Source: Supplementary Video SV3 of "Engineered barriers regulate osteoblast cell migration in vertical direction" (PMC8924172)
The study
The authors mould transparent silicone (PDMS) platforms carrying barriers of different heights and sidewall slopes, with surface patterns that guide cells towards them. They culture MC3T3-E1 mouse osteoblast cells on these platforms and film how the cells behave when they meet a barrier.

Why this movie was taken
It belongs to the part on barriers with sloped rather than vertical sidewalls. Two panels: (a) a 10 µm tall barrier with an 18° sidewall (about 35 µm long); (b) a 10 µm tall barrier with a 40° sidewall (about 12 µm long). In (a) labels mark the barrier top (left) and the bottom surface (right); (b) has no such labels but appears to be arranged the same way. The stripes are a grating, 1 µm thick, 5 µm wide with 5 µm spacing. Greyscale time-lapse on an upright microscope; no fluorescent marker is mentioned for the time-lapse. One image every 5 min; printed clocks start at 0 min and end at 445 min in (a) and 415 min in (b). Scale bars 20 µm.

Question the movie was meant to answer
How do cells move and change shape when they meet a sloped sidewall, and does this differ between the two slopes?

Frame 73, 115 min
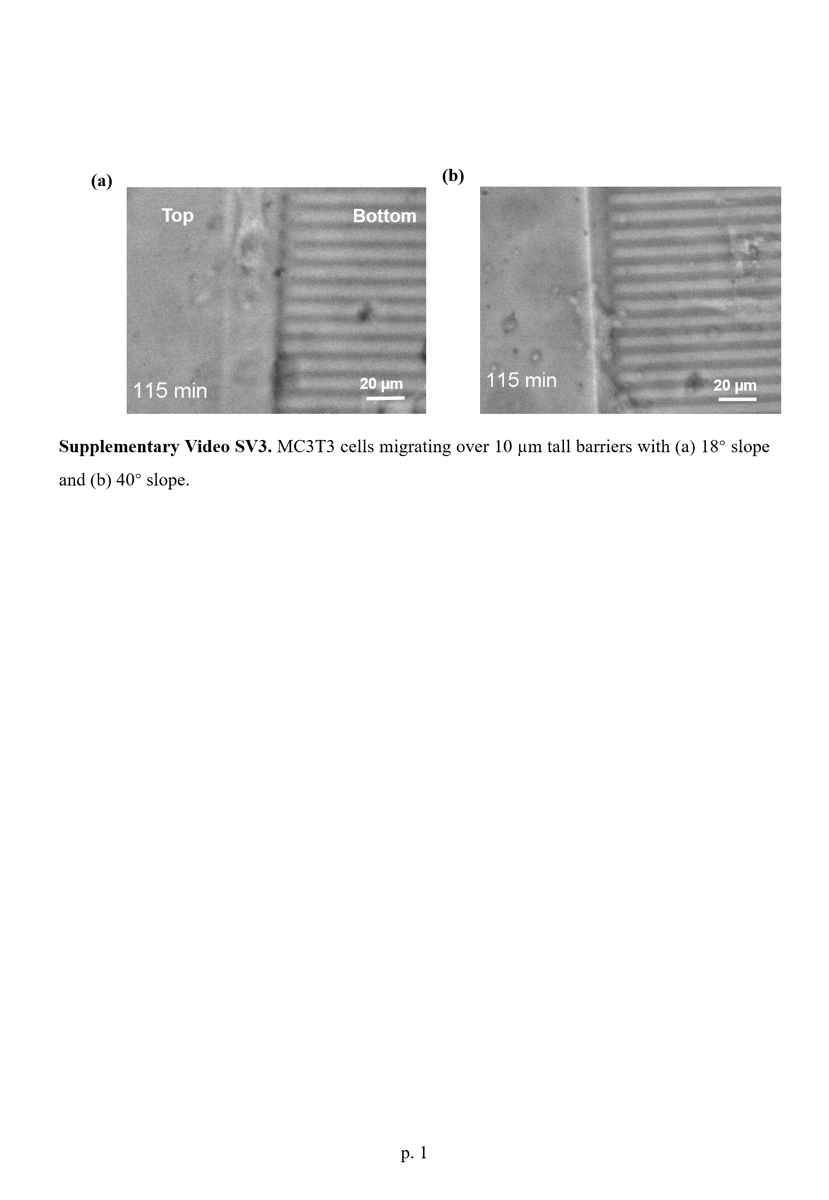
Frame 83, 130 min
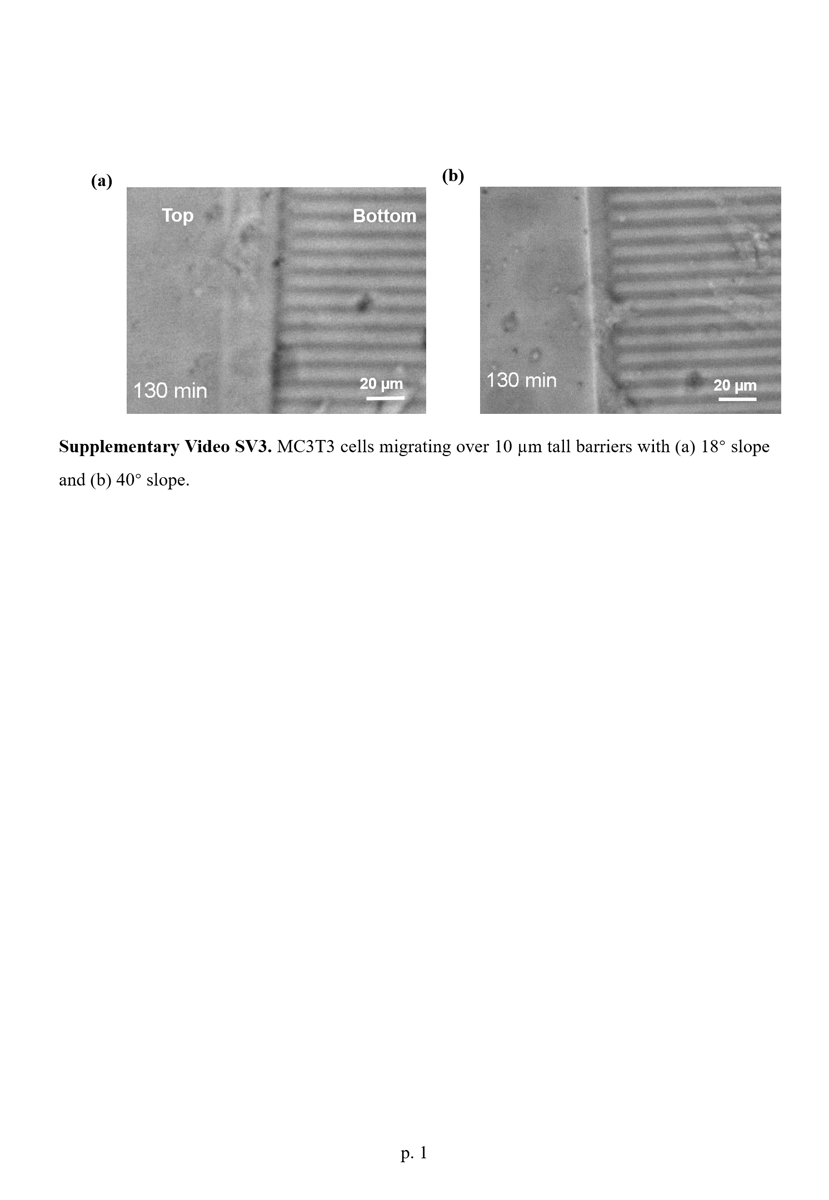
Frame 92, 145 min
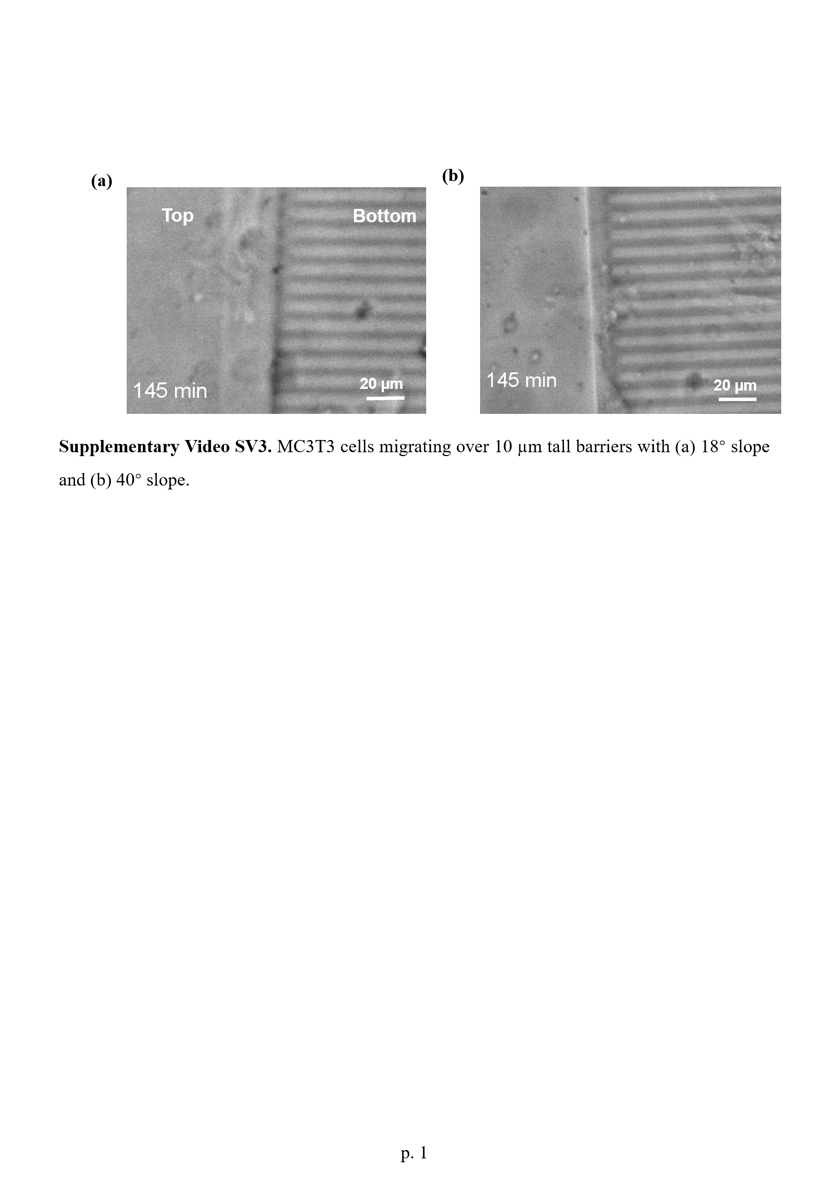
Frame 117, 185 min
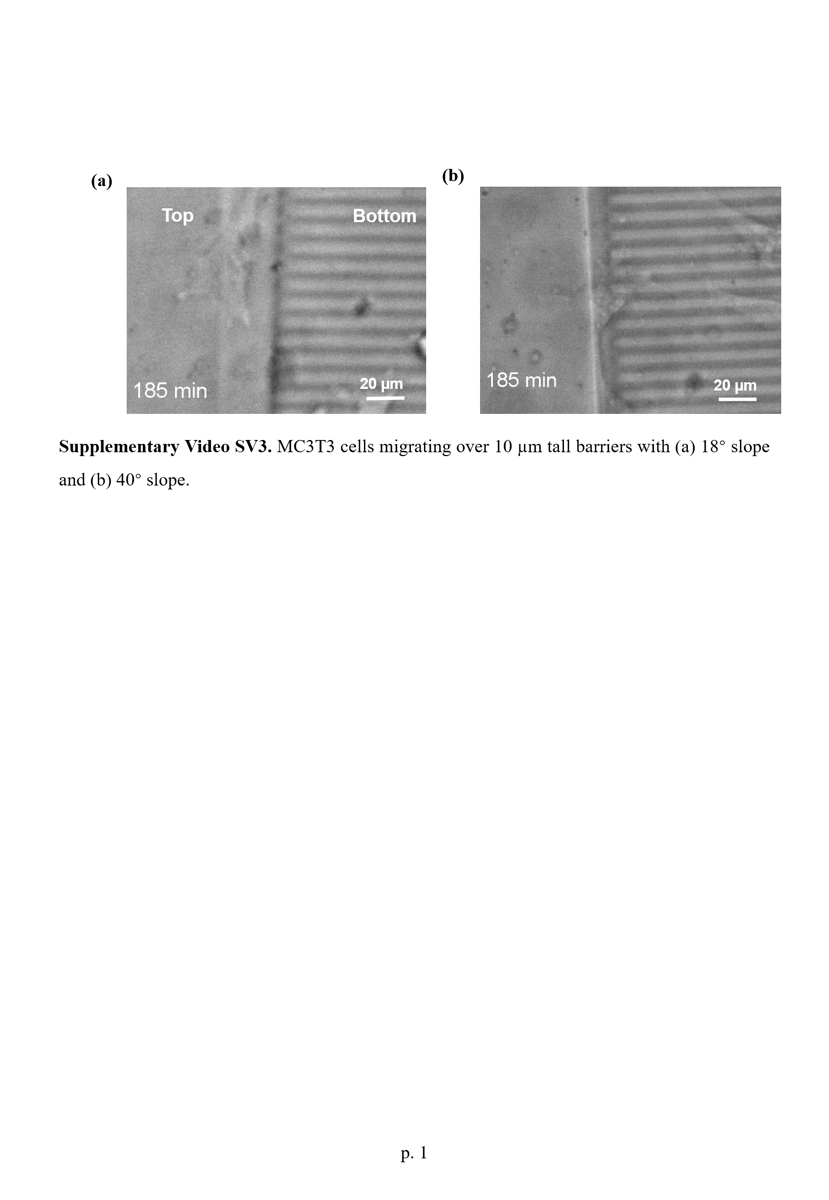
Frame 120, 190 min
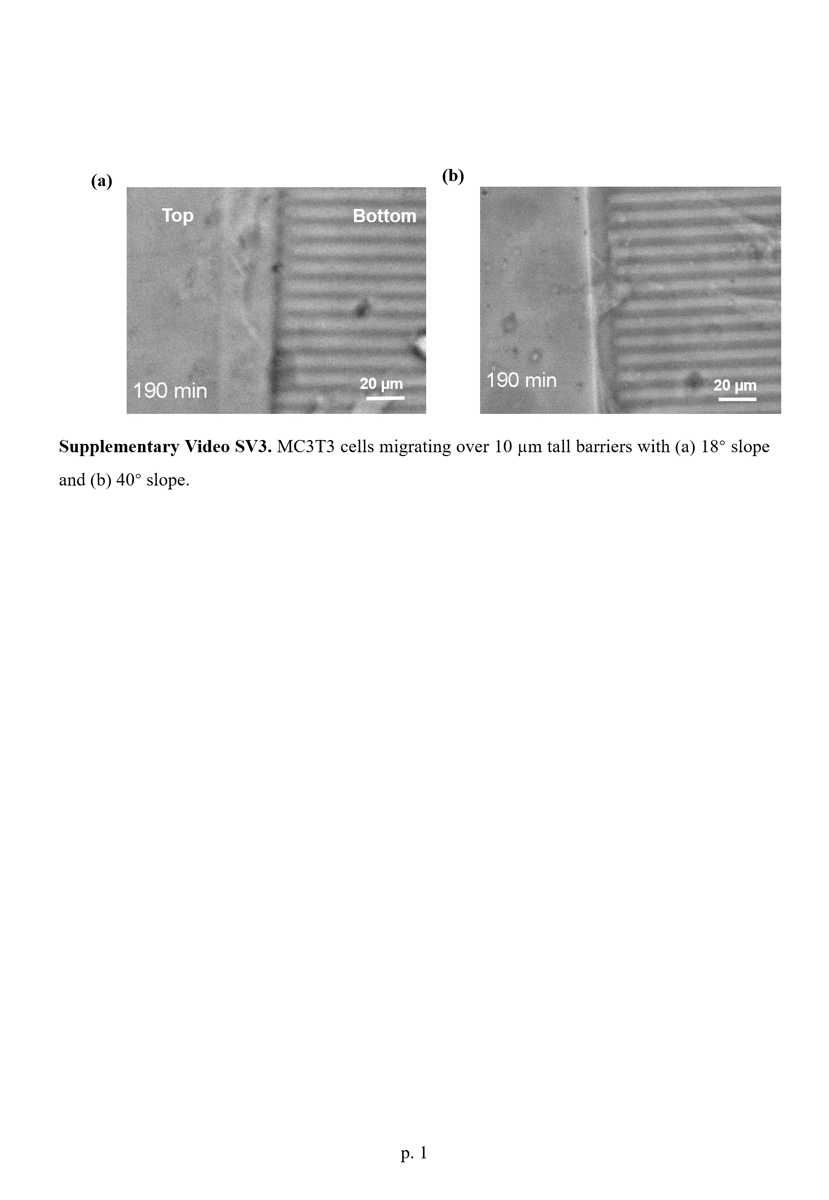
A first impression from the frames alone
Abrupt versus slow rear release follows the surface being left (grating or bare incline), not obviously the slope angle. Seen: three rear losses are abrupt, each within about one 5 min interval, and all are from tails lying on the grating: the 18° cell at 90-95 min, and the 40° cell at 290-295 and 345-350 min. The one slow peel, about 300-405 min, is the 18° cell leaving its smooth incline. The 18° cell therefore shows both modes on one slope. Established: many adherent cells on ridges align adhesions and stress fibres along them, and myosin helps detach the rear. Inference: tails on the ridges may be held by strong, aligned adhesions that store tension and fail together, whereas a rear on smooth silicone peels adhesion by adhesion. This would confound a reading in which steeper slopes cause recoil. There are only four events in two cells.

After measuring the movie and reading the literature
A cell end can snap off smooth silicone
Climbing bone cells can lose a long tail within five minutes, mostly from the ridged floor, but one cell end snapped back on smooth silicone and one tail left the ridges slowly, so these few events do not show that the surface decides how a tail lets go.

A crawling cell must let go at the back. The first reader proposed that sudden release belongs to the ridged floor and slow release to the smooth incline. The proper test, many matched tails on ridged and smooth floors, cannot be run here: there is one climbing cell per slope and no smooth-floor movie.

Two of the four reported events are confirmed by measurement. In the 40° panel the rear tip jumps about 25 µm at 290-295 min (14 µm at the strictest threshold) and a tail loses 55-64 µm at 345-350 min, while panel shifts stay within 2.8 px. The 18° loss at 90-95 min is visible but my measure shows no step. The slow 18° peel is faint, and processes still touch the lip at the end.

Adding the other movies gives ten scored events. Seven are abrupt, six on grating and one on smooth silicone. Three are slow, one on grating and two on smooth. The count therefore leans the reader's way, but it is small, not independent and not significant. It is not a rule. Both exceptions come from one SV1a cell: stretched out wholly on the smooth top, it lost its upper end by about 27 µm at 240-245 min (by eye), and earlier it took 195-215 min to clear its stump from the grating. That smooth-top end later re-extended, so it was not a permanent rear. The proposed mechanism, adhesions aligned along ridges, fits poorly: three abrupt releases came from cells lying obliquely to or across the ridges.

My preferred reading is that the shape of the cell end matters: thin tails go at once, broad stumps slowly. The 40° cell shows both in turn, a tail 2-5 µm wide and then a stump 10-22 µm wide that left gradually. But clean widths came from only one of five measured snaps, and one slowly lost stump was thin near its tip at one threshold. Only one of three measured tails lengthened before it snapped. So stored tension and adhesion failure are untested, and I hold the shape reading at about even odds. Slope angle cannot be judged.

The source paper does not measure tail release or recoil; its Figs 2 and 5-9, which I opened, show fixed cells, platforms or crossing statistics. Abrupt narrow-tail retraction is ordinary for mesenchymal cells (PMC10881163), and retraction on plain rigid glass is cited in PMC6414652. What remains is a familiar behaviour seen in a few osteoblasts at PDMS barriers, with no demonstrated dependence on surface.

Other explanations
1. Texture decides the mode. For: 6 of 7 abrupt losses were on grating and 2 of 3 slow ones on smooth. Against: SV1a has one exception in each direction; the two 40° tails lay about 64° and 25° off the ridges and the SV1b cell lay nearly across them by eye, so 3 abrupt releases came from oblique cells. As a strict rule with aligned adhesions about 0.05; as a weak tendency about 0.15.
2. Slope angle. For: both measured SV3 snaps are on 40°. Against: snaps at vertical barriers in SV1a, SV1b and SV2a, and a visual one on 18°. One cell per slope; untestable. About 0.05.
3. Tail bridging a step or ridges and held only at its tip. For: Fig. 7 shows gaps at vertical walls in climbing cells. Against: the SV1a smooth-top event has no step. About 0.15.
4. Variable contractility timing unrelated to surface or shape. For: SV1a's cell rounds and respreads repeatedly. Not tested. About 0.1.
5. Artefact. Panel (b) shifts are at most 2.8 px while tails move 45-117 px over unchanged grating. Below 0.03 for panel (b). The slow 18° peel may partly be low contrast.

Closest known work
Nearest: PMC10881163 (opened): fibroblasts make irregular, abrupt retractions of a narrow trailing edge, and mesenchymal tail retraction is rather abrupt and often passive through adhesion release. Same: sudden loss of a narrow tail. Differs: fibroblasts and keratinocytes, no barriers. Left as new: only that the same behaviour is visible in MC3T3-E1 cells at moulded PDMS barriers, with no new rule.
PMC6414652 (opened): rear adhesion failure with matrix recoil in aligned fibres; cites Chen's retraction of chick fibroblasts on rigid glass. Differs: elastic 3D fibres.
PMC6481732 (opened): aligned adhesive lines give uniaxial migration; the passages read do not compare tail snap by texture.
PMC5394287 (not opened; abstract): contact guidance constrains focal adhesions, the nearest support for the reader's mechanism.
PMC8924172 (source, opened).

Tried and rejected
18° grating-zone difference signal: the control zone tracked it because of stripe misregistration. Stripe straightness: no step at 90-95. First contiguous tip finder: unstable, replaced by last-above-threshold. Tail widths in all snaps: usable mainly for the 40° tail at 345 min; SV1b and SV2a masks broken, SV1a threshold-dependent. SV1a upper-edge script: mask edge hides the pre-snap tip under the 'Top' label, giving only 10-16 µm, so the raw image was read by eye. A dark line on the lower 40° incline gone by 195 min may be a lamella outline and was not counted. SV2b at 5-20 min may be two cells separating and was not counted.

